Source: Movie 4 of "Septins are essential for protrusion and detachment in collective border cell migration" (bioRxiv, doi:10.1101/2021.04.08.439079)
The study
Septins are filament-forming GTPases that can associate with membranes, actin and myosin. Border cells are a small group of cells, carrying two non-motile polar cells, that in normal egg chambers leaves the anterior epithelium and travels between the nurse cells to the oocyte. The authors lower individual septins by RNAi and examine the border cells in fixed and live egg chambers.

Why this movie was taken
It is one of the live recordings of Sep1 RNAi egg chambers, made to compare with a control movie. Stage 9 egg chambers were dissected and filmed in culture medium with insulin and low-melt agarose. There is one greyscale panel. The signal is most likely LifeActGFP, which labels F-actin, expressed with the RNAi by c306Gal4 (strong in anterior and posterior follicle cells, somewhat weaker in polar cells); the text does not state this for the movie itself. The file has 30 frames; the frame interval is not given. The scale bar has no printed value; it is probably 20 µm, as in the related figure panels.

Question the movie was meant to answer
How do the shape and position of the border cell cluster behave over time when Sep1 is reduced?

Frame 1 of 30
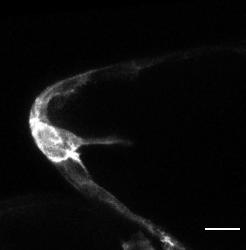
The border cells have been specified and are already reaching for the oocyte, but their bodies still sit in the anterior epithelium. Nurse cells fill the unlabelled interior, and thin follicle cells wrap them, visible here because c306Gal4 probably drives LifeActGFP in them.

In normal stage 9 chambers, polar cells secrete the JAK/STAT ligand Unpaired, which recruits four to eight neighbours as border cells. Oocyte-derived PVR and EGFR ligands then bias Rac-driven actin protrusion toward the posterior. E-cadherin gives the leader a grip on nurse cells, while myosin rounds the group and helps it detach and squeeze through. Septins could link membrane, actin and myosin in these steps, so lowering Sep1 tests whether the cluster can control its protrusions, hold its shape and move.

At this moment one cell, or a closely packed few, tapers into a slender process, probably along a nurse cell junction, about 1.4 scale bars long and 0.15 wide (roughly 28 by 3 µm if the bar is 20 µm). A second, F-actin-rich process of about 0.6 bar runs from the group along the neighbouring follicle cell, perhaps a grip that still holds it. F-actin is also dense around the rounded mass at the tip, probably polar cells and border cell cortex. Direction sensing therefore seems at least partly intact. One frame cannot separate delayed detachment from a cluster about to leave, since wild-type clusters also send out a front extension first, mostly single and up to 18 µm long in one study [PMC9519887].

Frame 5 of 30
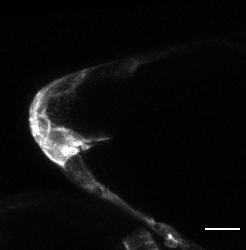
The border cells lose their long process and rebuild a shorter one without leaving the epithelium. The slender protrusion persists at first, while the short process along the follicle cell disappears. The long one then collapses within one frame into a broad, ragged front that briefly carries the group's leading edge about 0.3 scale bar forward. This front blunts and falls back, and a new spike of about 0.7 bar grows out, thinner than the first. Its renewed posterior aim suggests guidance signalling still biases Rac-driven actin assembly. The first process probably failed to hold its E-cadherin grip on the nurse cells, or actomyosin pulled it back; part of it could also have left the focal plane.

As the process shortens, F-actin builds into a dense patch at the inner front of the group, beside the neighbouring follicle cells, perhaps from retracted material, new assembly or contraction. Separate cortical outlines now show several cells packed at the tip, favouring a group over a single cell. The forward surge of the front is not kept, so protrusion is not yet becoming net migration. Wild-type front extensions also lengthen and contract before departure [PMC9519887], so this turnover alone does not reveal a Sep1 defect.

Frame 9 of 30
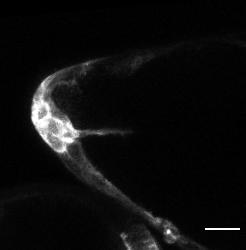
The border cells hold on to their new process and lengthen it, yet still do not pull themselves out of the epithelium. The spike stays between 0.8 and 1 scale bar for most of the interval, its base widens briefly into a cone continuous with the front of the group, and it then reaches about 1.5 bars, as far as the first process. The last gain comes within one frame, so part of it may be process coming into focus. Regrowth along nearly the same line suggests that guidance, and perhaps the path between nurse cells, still directs actin assembly. A very short side spike on the nurse cell-facing surface appears and is gone by the next frame, so the group can start protrusions elsewhere but does not sustain this one.

Behind it, the dense F-actin patch first strengthens and then disperses: the group briefly rounds up, then F-actin outlines several separate cells, with a small bright-edged one at the base of the process. This favours cortical remodelling over a lasting contractile knot, though focus may contribute. Allowing for the drift of the whole chamber, the front of the bodies gains no ground and their border with the dimmer follicle cell shifts slightly back toward the anterior tip. Reach without body advance, now repeated, hints at weak traction or incomplete detachment, but controls may also pause before leaving.

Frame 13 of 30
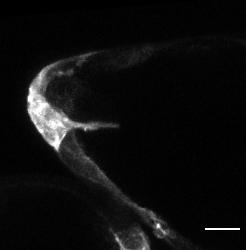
The border cells keep their grip on the nurse cells but still do not turn it into departure. The process holds its course and stays near 1.3 to 1.5 scale bars, ending slightly shorter, while its proximal half thickens: an F-actin-rich swelling appears near the base, spreads a little toward the tip and becomes ragged. This could be fresh actin assembly, cytoplasm entering the process, or a second protrusion following the first. The process's persistence weakens the idea that every extension quickly loses its hold.

Behind it, the bodies lose the rounded outlines seen earlier and settle into a wedge flattened along the chamber's edge, partly perhaps through a focus change. A straight, F-actin-rich border meets the dimmer neighbouring follicle cell, suggesting the group remains attached under tension. In normal clusters, myosin-driven rounding aids detachment; low Sep1 might weaken it here, but a control pausing before leaving could look similar.

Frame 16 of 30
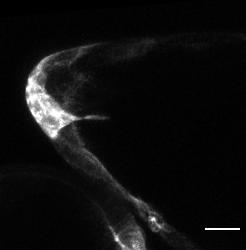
The border cells shorten their process and draw its thickened base back toward the bodies, again without leaving the epithelium. The process first keeps its length and ragged swelling. The tip then retracts as the swelling gives way to an F-actin-rich cone at the group's front, leaving a thinner process of about one scale bar with a narrow neck. Rearward actin flow or actomyosin contraction could fold the swelling into the body, although part of it may have left focus. Because the cone recedes rather than following the process inward, the swelling now looks less like the start of body entry.

Behind it, the cell beside the dimmer follicle cell rounds up briefly, then is drawn out again, with a concave border and F-actin at its outer corner, so the straight border noted earlier was not fixed. These shape changes do not free the cells; continued anchorage or poor traction could explain that, and a Sep1 effect remains unproven.

Meanwhile a faint F-actin network becomes clearer over the nearest nurse cell, between the group and the follicle cells on the opposite side of the tip. The germline should not express the reporter, so this is probably thin follicle or border cell membrane lying over or between nurse cells, perhaps brought into view as the chamber shifts.

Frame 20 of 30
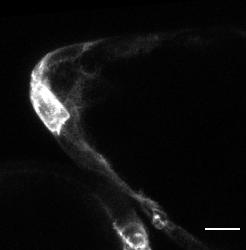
The border cells fully withdraw their second process and gather into a compact block that is still seated in the epithelium. The process shortens from its tip, then its remaining length disappears abruptly, and the cone at its base collapses into a blunt front. This stepwise loss favours true retraction, although the last remnant may have left focus. Probably its E-cadherin grip on the nurse cells failed while actomyosin pulled the front back.

As the front collapses, F-actin becomes dense along the group's nurse cell-facing side, and a brief bright patch at the front gives way to a crisp cortical rim. That fits retracted or newly assembled actin joining a contractile cortex. In the last frame the smooth concave border with the dimmer follicle cell turns jagged with short spikes, perhaps because the process no longer pulls it taut.

The faint F-actin network in the nurse cell region strengthens and now forms a band that meets the front corner of the group and continues toward the follicle cells on both sides. It could be follicle cell surface coming into the plane of view, or a thin sheet linking the group to the epithelium; the movie does not separate these.

Two extensions have now ended without body advance, strengthening the case for poor traction or persistent anchorage. Compaction could also precede detachment, so a Sep1 effect still needs the control comparison.

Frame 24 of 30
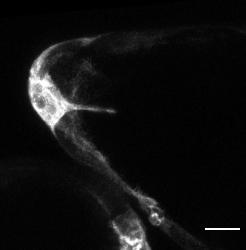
The border cells launch a third process straight from their compact state, so that rounding-up was a pause between extensions rather than a step into detachment. A short spike forms at the front corner, lengthens quickly, then slows near 1.2 scale bars, with a cone at its base and a slightly F-actin-rich tip. This progressive growth favours real extension over a process drifting into focus. It again heads posteriorly between nurse cells, so guidance and Rac-driven actin assembly probably remain working with Sep1 lowered. At about 0.1 bar wide, it is thinner than the first process was.

From the same front corner a faint F-actin strand runs at an angle to the process, across the face of the nearest nurse cell. It is sharpest while the new spike is short and fades afterwards, and could be a weak side protrusion or the edge of a follicle cell sheet.

The dense F-actin along the nurse cell side loosens into outlines around several rounded, dimmer areas, probably cell bodies or nuclei, perhaps as the contractile cortex relaxes or the focus shifts. The jagged border with the dimmer follicle cell smooths while the spike is still short, so a long, taut process is not needed for this. In the last frame its outer corner is drawn into a thin tail along the epithelium, consistent with continued anchorage. The bodies have not advanced, which points again to traction or release, not protrusion, as the failing step.

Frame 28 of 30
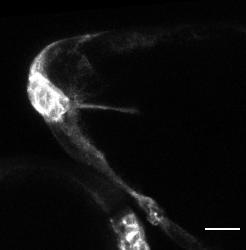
The border cells push their third process to the greatest reach yet, about 1.9 scale bars, while their bodies compact behind it and stay in the epithelium. The tip advances steadily, then stalls as it dims. The process is also thin, about 0.1 bar (2 µm if the bar is 20 µm), roughly two-thirds the width of the first. Meanwhile the F-actin-rich cone at its base comes and goes, and ends as a neck no brighter than the shaft, joined to a blunt front. Its actin and cytoplasm may have fed the extension, or cortical contraction may have drawn them back. Signal persists across the neck, so the process probably stays connected.

Fine, faint F-actin filaments now fan out from the base of the process over the nearest nurse cell. They may be small protrusions that never grow, or retraction fibres, or an adjoining thin cell surface.

The thin tail along the epithelium is lost early, and the concave border with the dimmer follicle cell straightens, then bulges and turns ragged with short spikes in the last frame. That contact is remodelling, yet no body advance follows.

Rounding no longer requires retraction, as it seemed to earlier. Long reach and compaction now coexist without migration, pointing to poor force transmission through a thin process or to anchorage elsewhere. In other work, very thin extensions induced by E-cadherin also failed to free border-like cells [PMC9519887]. Linking this to Sep1 still needs the control.

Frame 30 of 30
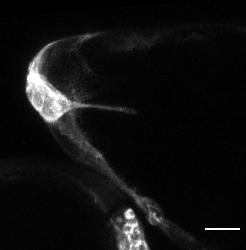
The border cells keep their third process extended and thicken its root again, but end the recording still seated in the anterior epithelium. The process stays at about 1.7 to 1.9 scale bars with its tip nearly stationary, while the faint neck persists for a frame and then gives way to a short F-actin-rich cone. New actin or cytoplasm may have refilled it, though a focus change could look the same. The shaft remains thin, about 0.1 bar, and the faint filaments still fan out from its base over the nearest nurse cell.

Behind it, the ragged border with the dimmer follicle cell smooths at once into an F-actin-rich rim, so its raggedness was brief. Several rounded cell bodies or nuclei stand out. F-actin stays dense along the nurse cell side and where the group meets the anterior follicle cells, a possible remaining anchor.

Across the movie, three posteriorly aimed extensions bring no net body advance; allowing for chamber drift, the group's border with the dimmer follicle cell ends about 0.2 bar nearer the anterior tip. Guidance and protrusion seem to work, but the protrusions stay thin; detachment or traction probably fails. Attributing that to Sep1 loss, rather than a long pause, requires a control at the same stage and the missing frame interval.

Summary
Border cells normally leave the follicular epithelium by coupling guided, Rac-driven protrusion and E-cadherin grip on nurse cells to actomyosin contraction and release from their neighbours. Here, with Sep1 lowered, the group repeatedly protrudes but stays in the anterior epithelium. At frame 1 it already extends a process of about 1.4 scale bars, which collapses at frame 3. A second process, begun by frame 5, reaches 1.5 bars by frame 9, thickens by frame 13, shortens to about one bar by frame 16 and is gone by frame 20, when the group is compact. A third starts at frame 21, is about 1.2 bars at frame 24, peaks near 1.9 at frame 28 and is still about 1.7 at frame 30. The processes are thin, about 0.15 bar at first and 0.1 bar for the third. Meanwhile the bodies change from rounded to wedge-shaped to compact, and F-actin shifts along the nurse cell side and follicle cell borders. From about frame 13 a faint F-actin network also appears over the nearest nurse cell. The whole chamber drifts by about one bar; after allowing for this, the bodies make no posterior advance. Guidance and actin assembly seem to work; traction or detachment is probably limiting. The frame interval is unknown, so times are frame numbers.

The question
The movie answers partly. It clearly shows the position: the cluster remains at the anterior tip throughout (frames 1, 9, 16, 24, 30), with no net body advance. It also shows an unstable shape. The group is multicellular with a long process at frame 9, wedge-like at frame 16, compact without a process at frame 20, and compact with a long process at frames 28 and 30. Its protrusions are long but thin. In the control recording, Movie 1, the lead cell instead forms a broad front about half as wide as the cluster, and the cluster travels more than its own diameter. That control appears already free of the epithelium at its first frame, so it does not show what a normal cluster does before leaving. Another Sep1 RNAi chamber, Movie 3, also stays at the anterior end but is rounder, with only short spikes, so a long process is not a constant feature. In wild type, a front extension is almost always present before detachment and the body then moves toward it [PMC9519887]; here that last step is missing. The movie cannot by itself show that Sep1 loss causes this, because it is one chamber with no stage-matched control, no frame interval and possibly a single focal plane.

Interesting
1. All three long processes aim posteriorly from the same part of the group. Side spikes are short or faint: one along the follicle cell at frame 1, one at frame 8 and a fan of fine filaments around the base at frames 27–30. A leader cell may persist, or a nurse cell junction may offer a preferred track. Confidence is moderate for the pattern, low for the cause. Label single border cells and nurse cell membranes in 3D, or photoinhibit Rac in the leader.

2. The longest process is also thin, and coexists with a compact body (frames 28–30). Force may pass poorly from tip to body. In other work, very thin E-cadherin-induced extensions failed to bring delamination and were suspected of lacking traction, though those never retracted, while two of the three here were lost [PMC9519887]. Confidence is moderate for thinness, low for the force explanation. Image z-stacks with myosin and an E-cadherin tension sensor, then cut the process and measure recoil.

3. The border with the dimmer follicle cell changes shape quickly: it is jagged at frame 20, drawn into a tail at frame 24 and ragged at frame 28, each state fading by the next frame. F-actin stays dense at the anterior follicle cell contact, and a faint band joins the group's front corner to the epithelium from about frame 18. Anchorage may lie at either place, although the band may only be follicle cell surface coming into view. Confidence is moderate for the remodelling, low for anchorage. Ablate each contact separately in control and Sep1 RNAi chambers and see whether the cluster leaves.

